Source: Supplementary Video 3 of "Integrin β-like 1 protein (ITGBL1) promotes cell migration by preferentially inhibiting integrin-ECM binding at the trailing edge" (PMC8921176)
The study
The authors lower ITGBL1 with siRNA or raise it with plasmid DNA in cultured cells and examine how the cells move. ITGBL1 is a secreted protein that the same group had earlier linked to integrins, the receptors that attach cells to the extracellular matrix.

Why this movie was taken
It is one of three matching movies (control, ITGBL1 siRNA, ITGBL1 cDNA). This one should be the ITGBL1 cDNA (overexpression) condition. Human chondrocytes, originally from fetal femoral cartilage, were transfected also with membrane-GFP (green, marks the cell membrane) and placed on fibronectin-coated coverslips. Single panel, confocal microscope, one image about every 10 min for 7 h. No clock or scale bar is visible in the frames shown.

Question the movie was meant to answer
How do the front and rear edges of a cell with extra ITGBL1 behave over several hours?

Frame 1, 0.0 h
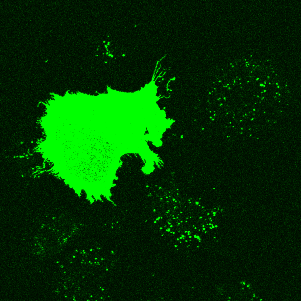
A chondrocyte sits spread on fibronectin, gripping it through integrins that link the matrix to the actin cytoskeleton inside. In migrating cells generally, actin polymerisation pushes the front outward, new integrin adhesions hold it, and myosin contraction plus adhesion release brings the rear along. Movement therefore needs adhesions that turn over, neither too weak nor too persistent. This cell should be overexpressing ITGBL1, a secreted protein linked to integrins, so the movie asks whether extra ITGBL1 changes how protrusion and release are balanced. Being secreted, it could also reach neighbouring cells.

At the start the cell is broad and well attached, with no obvious single front. Membrane-GFP reveals fine fibres at one drawn-out corner and along the opposite flank; these are probably retraction fibres left where the edge has withdrawn, though some may be filopodia. The smooth, inward-curving margin between anchored corners suggests contractile tension. Beside a deep bay, two blunt lobes could be young protrusions or remnants of a withdrawing edge, and one frame cannot decide. The signal is saturated, so ruffles over the cell body are hidden. Nearby cells appear only as clustered puncta, probably vesicles in cells with little membrane-GFP, so their edges cannot be followed.

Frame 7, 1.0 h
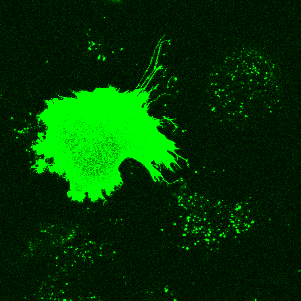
The chondrocyte is probing in several directions without committing to one front. Its drawn-out corner pushes along the old fibres into a broad arm by 0.3 h, stalls, then withdraws between 0.7 and 1.0 h, leaving long thin fibres still tethered beyond it. Actin-driven extension probably outpaced the making of adhesions strong enough to resist myosin pull; the tethers are now clearly retraction fibres, where small attachments outlast the retreating edge. As the arm collapses, the inward-curved margin beside it bulges outward, consistent with released tension or new protrusion there.

The opposite flank runs the reverse sequence: it retreats until 0.5 h, exposing a fringe of fibres, then sends blunt lobes back over that ground by 0.7 h. The two lobes beside the bay, unresolved earlier, advance and merge, then taper into fibres as their edge withdraws. The cell body barely moves, so edge turnover is fast but uncoordinated. Without the control, this cannot be credited to ITGBL1.

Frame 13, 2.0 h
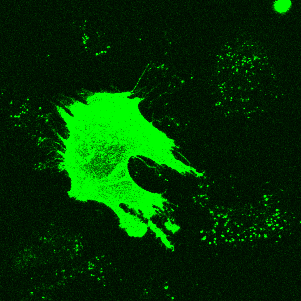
The chondrocyte is beginning to polarise, with protrusion on the bay side now paired with withdrawal on the opposite flank. Protrusion leads: a blunt lobe appears beside the bay at 1.2 h, frays by 1.3 h, and is replaced by a larger lobe from 1.5 h that lengthens into a broad, many-tipped arm. Repeated actin-driven attempts probably persisted once new integrin adhesions held. The gaps inside the arm suggest separate lobes that only partly fused. Across the bay, the other arm lengthens and tapers, so the front is split in two.

The far flank gives ground throughout, most clearly after 1.7 h, leaving a fringe of retraction fibres, while the older tethers from the collapsed corner thin and shorten as attachments are lost. Margins between front and rear become smooth and inward-curved, consistent with myosin tension along the new axis. The cell body has shifted only slightly. The punctate neighbour ahead also shifts away, so a shared cue is possible but untested.

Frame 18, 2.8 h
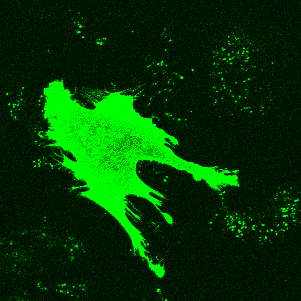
The chondrocyte now stretches along one axis, but its polarity is still contested because the rear has started protruding again. Small lobes appear on the retreating flank at 2.2 h, and by 2.3 h a broad lobe has surged over the retraction fibres there. A second lobe beside it at 2.5 h is gone by 2.7 h, while the first frays, narrows and partly refills. Fast actin-driven extension probably gets stabilised only where adhesions hold, and fibres left on the matrix may guide it. The 2.0 h polarisation was therefore incomplete.

Ahead, both arms lengthen. One spreads a terminal lobe by 2.5 h on a narrowing stalk; in the other, competing tips collapse into a single process, leaving a bulb-ended thread still tethered. Such narrow stalks suggest tension between anchored tips and body. The body's dim centre edges forward and the last long corner tether disappears by 2.7 h, so some rear release continues. The neighbour ahead keeps moving away.

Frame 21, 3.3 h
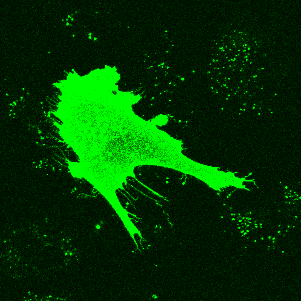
The chondrocyte is shifting its protrusion away from the former front, so the labels "front" and "rear" no longer hold well. On the flank that had been retreating, the older corner lobe narrows while a small lobe pushes over the retraction fibres beside it at 3.0 h. By 3.2 h this has grown into a broad protrusion that stays large at 3.3 h. It fills the gap between the earlier lobes and then runs past it, with nearly half its area on ground the cell has not covered before in the movie. Deposited membrane or surviving adhesions may have eased the start, though this is a guess; they cannot explain the outer part, which fits a fresh burst of actin-driven spreading on fibronectin.

The leading side is mixed. The middle process collapses to bare tethers between 3.0 and 3.2 h, and the lower arm shortens, its bulbous tip splitting into fine fibres as its end attachments probably yield to tension. The other arm surges to its farthest reach yet at 3.0 h, then frays and gives back part of that gain while its stalk thickens. The adjoining side flank retreats, leaving a fringe of fibres, and a bulb-shaped protrusion appears on the opposite side at 3.3 h. The cell's dim centre hardly moves, so these edges are still competing rather than carrying the body forward.

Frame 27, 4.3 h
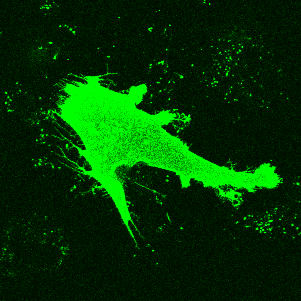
The chondrocyte repolarises toward its surviving arm, so the switch of front suggested at 3.3 h was short-lived. The old-rear protrusion sends out a narrow tip at 3.5 h, then collapses by 3.7 h to a ragged edge with retraction fibres, and does not regrow. At the same time the arm's frayed tip becomes blunt and advances, carrying a broad terminal lobe by 4.0 h and again at 4.3 h. Actin assembly and adhesion are probably now favoured there, perhaps because fewer edges compete.

The side flank beyond the lower arm retreats, drawing long retraction fibres, while that arm thins to threads still anchored near its old tip, so release there lags. On the opposite flank, lobes swell, fray and reappear within tens of minutes, sometimes leaving lacy membrane: frequent protrusion with poor stabilisation. A faint sheet appears in the bay at 4.3 h, possibly a thin new lamella. The dim centre becomes diffuse and seems to shift slightly armward, hinting that the body is beginning to follow.

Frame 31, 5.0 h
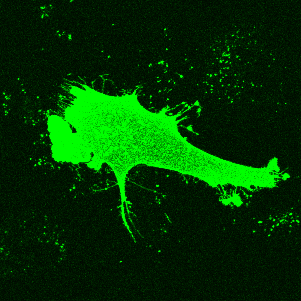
The chondrocyte keeps its arm but has not settled on it as the only front: a broad lobe erupts from the flank that had been retreating. Only a small bud shows there at 4.8 h, yet by 5.0 h the lobe covers many of the retraction fibres, leaving gaps where it meets the body. Such speed fits a burst of actin-driven spreading, though its smooth, rounded outline also allows a pressure-driven bleb.

The arm's tip reaches farther at 4.5 h, frays by 4.8 h and barely gains ground overall, while a side lobe forms beneath it on thin tethers. On the opposite flank, lobes enlarge and then collapse to fibres, again suggesting protrusion without lasting adhesion. Release does progress: the lower arm thins to a thread still anchored at its end, and the old rear margin draws back.

The faint bay sheet noted at 4.3 h is gone by 4.5 h, so it was not a lasting lamella.

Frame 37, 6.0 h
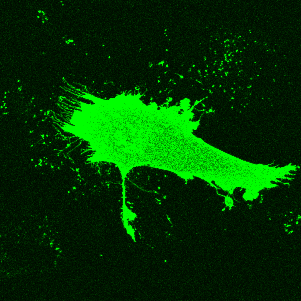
The chondrocyte resolves the contest in favour of its arm, at least for now, and the rear lobe proves transient. That lobe joins the body by 5.2 h and turns ragged, then its edge withdraws steadily through the rest of the hour, leaving a long fringe of retraction fibres. Such anchored fibres suggest the lobe had adhered, which makes a simple bleb less likely. Myosin pull with adhesion release probably drives the retreat.

The arm advances in bursts: its tip surges to the edge of the field at 5.3 h, falls back, surges again at 5.8 h, then frays, for a small net gain and a broader end. The flank beside it, where lobes previously kept failing, now fills partly outward. With the rear drawn in, the centre of the whole cell moves armward by about a sixth of its early width, so some true translocation has begun.

The lower arm stays anchored at its end. Swellings appear progressively farther out along it at 5.3 and 5.5 h, then again at 5.8 and 6.0 h, possibly travelling actin waves or pushed cytoplasm.

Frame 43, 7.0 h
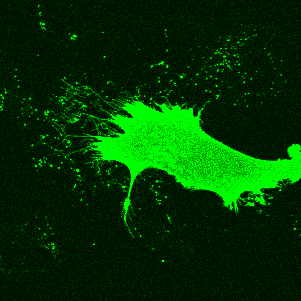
The chondrocyte now translocates, with front advance and rear release finally working together. Its arm stays beyond the field from 6.2 h, so its true gain is unknown. The rear draws in by about a quarter of the cell's early width over the hour and splits around a deepening notch, leaving long fibres anchored to the matrix. A blunt lobe at one rear corner at 6.5 h is pulled back by 7.0 h and, unlike the earlier and larger rear surges, does not interrupt the retreat. The dim centre shifts clearly armward, consistent with myosin contraction pulling the body as rear adhesions yield.

Release remains uneven: the lower arm's base moves with the body while its far end stays tethered and thins to fibres. One swelling has reached that end by 6.2 h and fades by 6.7 h, while another farther in stays put, so some material was probably carried outward but not all of it travels. Beneath the main arm, lobes still swell and fray, so local protrusion remains unstable. Bulbs and rings on the rear fibres could be migrasomes, though this is a guess.

Overall, this cell polarised only after hours of competing edges; whether ITGBL1 slowed or helped that needs the matching movies.

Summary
A migrating chondrocyte moves by pushing its front out with actin, holding that ground through integrin adhesions to fibronectin, and drawing in its rear through myosin contraction and adhesion release. Membrane-GFP shows only the edges; the molecular roles are inferred from other work. At 0 h the cell was broad, with no clear front. In the first hour it extended and withdrew lobes in several directions. By 2.0 h it had two arms opposite a retreating rear, but the rear surged forward again at 2.3–3.3 h and at 5.0 h. One arm, already present at 2.0 h, outlasted its rivals, touched the field's edge at 5.3 h and stayed beyond it from 6.2 h. The rear then withdrew, leaving long retraction fibres at 7.0 h. The body crept armward from early on but made most of its progress after 5.0 h. Movement thus built up from unequal survival of protrusions, with slow, uneven rear release.

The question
Partly answered. In this cell, the front is long-lived as an arm but its tip is unsteady, surging and fraying while it lengthens (3.0–3.3 and 5.0–6.0 h). The rear can revert to protrusion (2.3–3.3 and 5.0 h), then retracts into tethered fibres by 7.0 h. One side arm stays anchored at its far end while its base moves with the body, so release is incomplete.

The two matching movies, taken in file order as control and siRNA, each show a cell with one steady front. Over the first 3.2 h, about 55–60% of newly gained area here was still covered 30 min later, against about 70–75% in the control cell and 70–80% in the siRNA cell. The cell's centre wandered, with net displacement only a quarter to a third of its path, while both other cells moved almost straight. Less durable protrusion fits a report, as reviewed elsewhere, that ITGBL1 from chondrocytes binds integrins and lowers their activity (PMC7563769). It remains one cell per condition, ITGBL1 level and adhesion are not visible, the condition is inferred from file order, and the front leaves the field. Many cells must be measured before crediting ITGBL1.

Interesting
1. The cell leaves lasting membrane on the matrix. Puncta where a corner arm collapsed by 1.0 h, some of them broken tethers, keep the same pattern to 7.0 h, so some puncta are probably this cell's trail, not neighbours. Moderately sure. The rings at 7.0 h could be migrasomes (low confidence); test with TSPAN4 labelling and electron microscopy.

2. Rear lobes often regrow over ground the cell covered before: most of the 2.3 h lobe and all of the 5.0 h lobe. Nearly half of the 3.2–3.3 h lobe, however, spread onto new ground, so old tracks are not required. In epithelial cells, footprints favour return to visited areas (PMC8257581); whether chondrocytes use them is unknown, low confidence. Image paxillin and actin together, cut the fibres by laser, and compare regrowth there with regrowth on bare fibronectin.

3. Punctate neighbours shift in different directions, by far more than the small stage drift (about 2% of the field). The neighbour ahead had already moved about half a cell width by 2.0 h, before the arm's main extension, while another neighbour drifted toward the cell. Repulsion by the arm is therefore unlikely as the first cause; earlier contact with lobes, a secreted signal or independent wandering remain possible. Low confidence. Label all membranes, and compare isolated with paired cells and medium with or without ITGBL1.

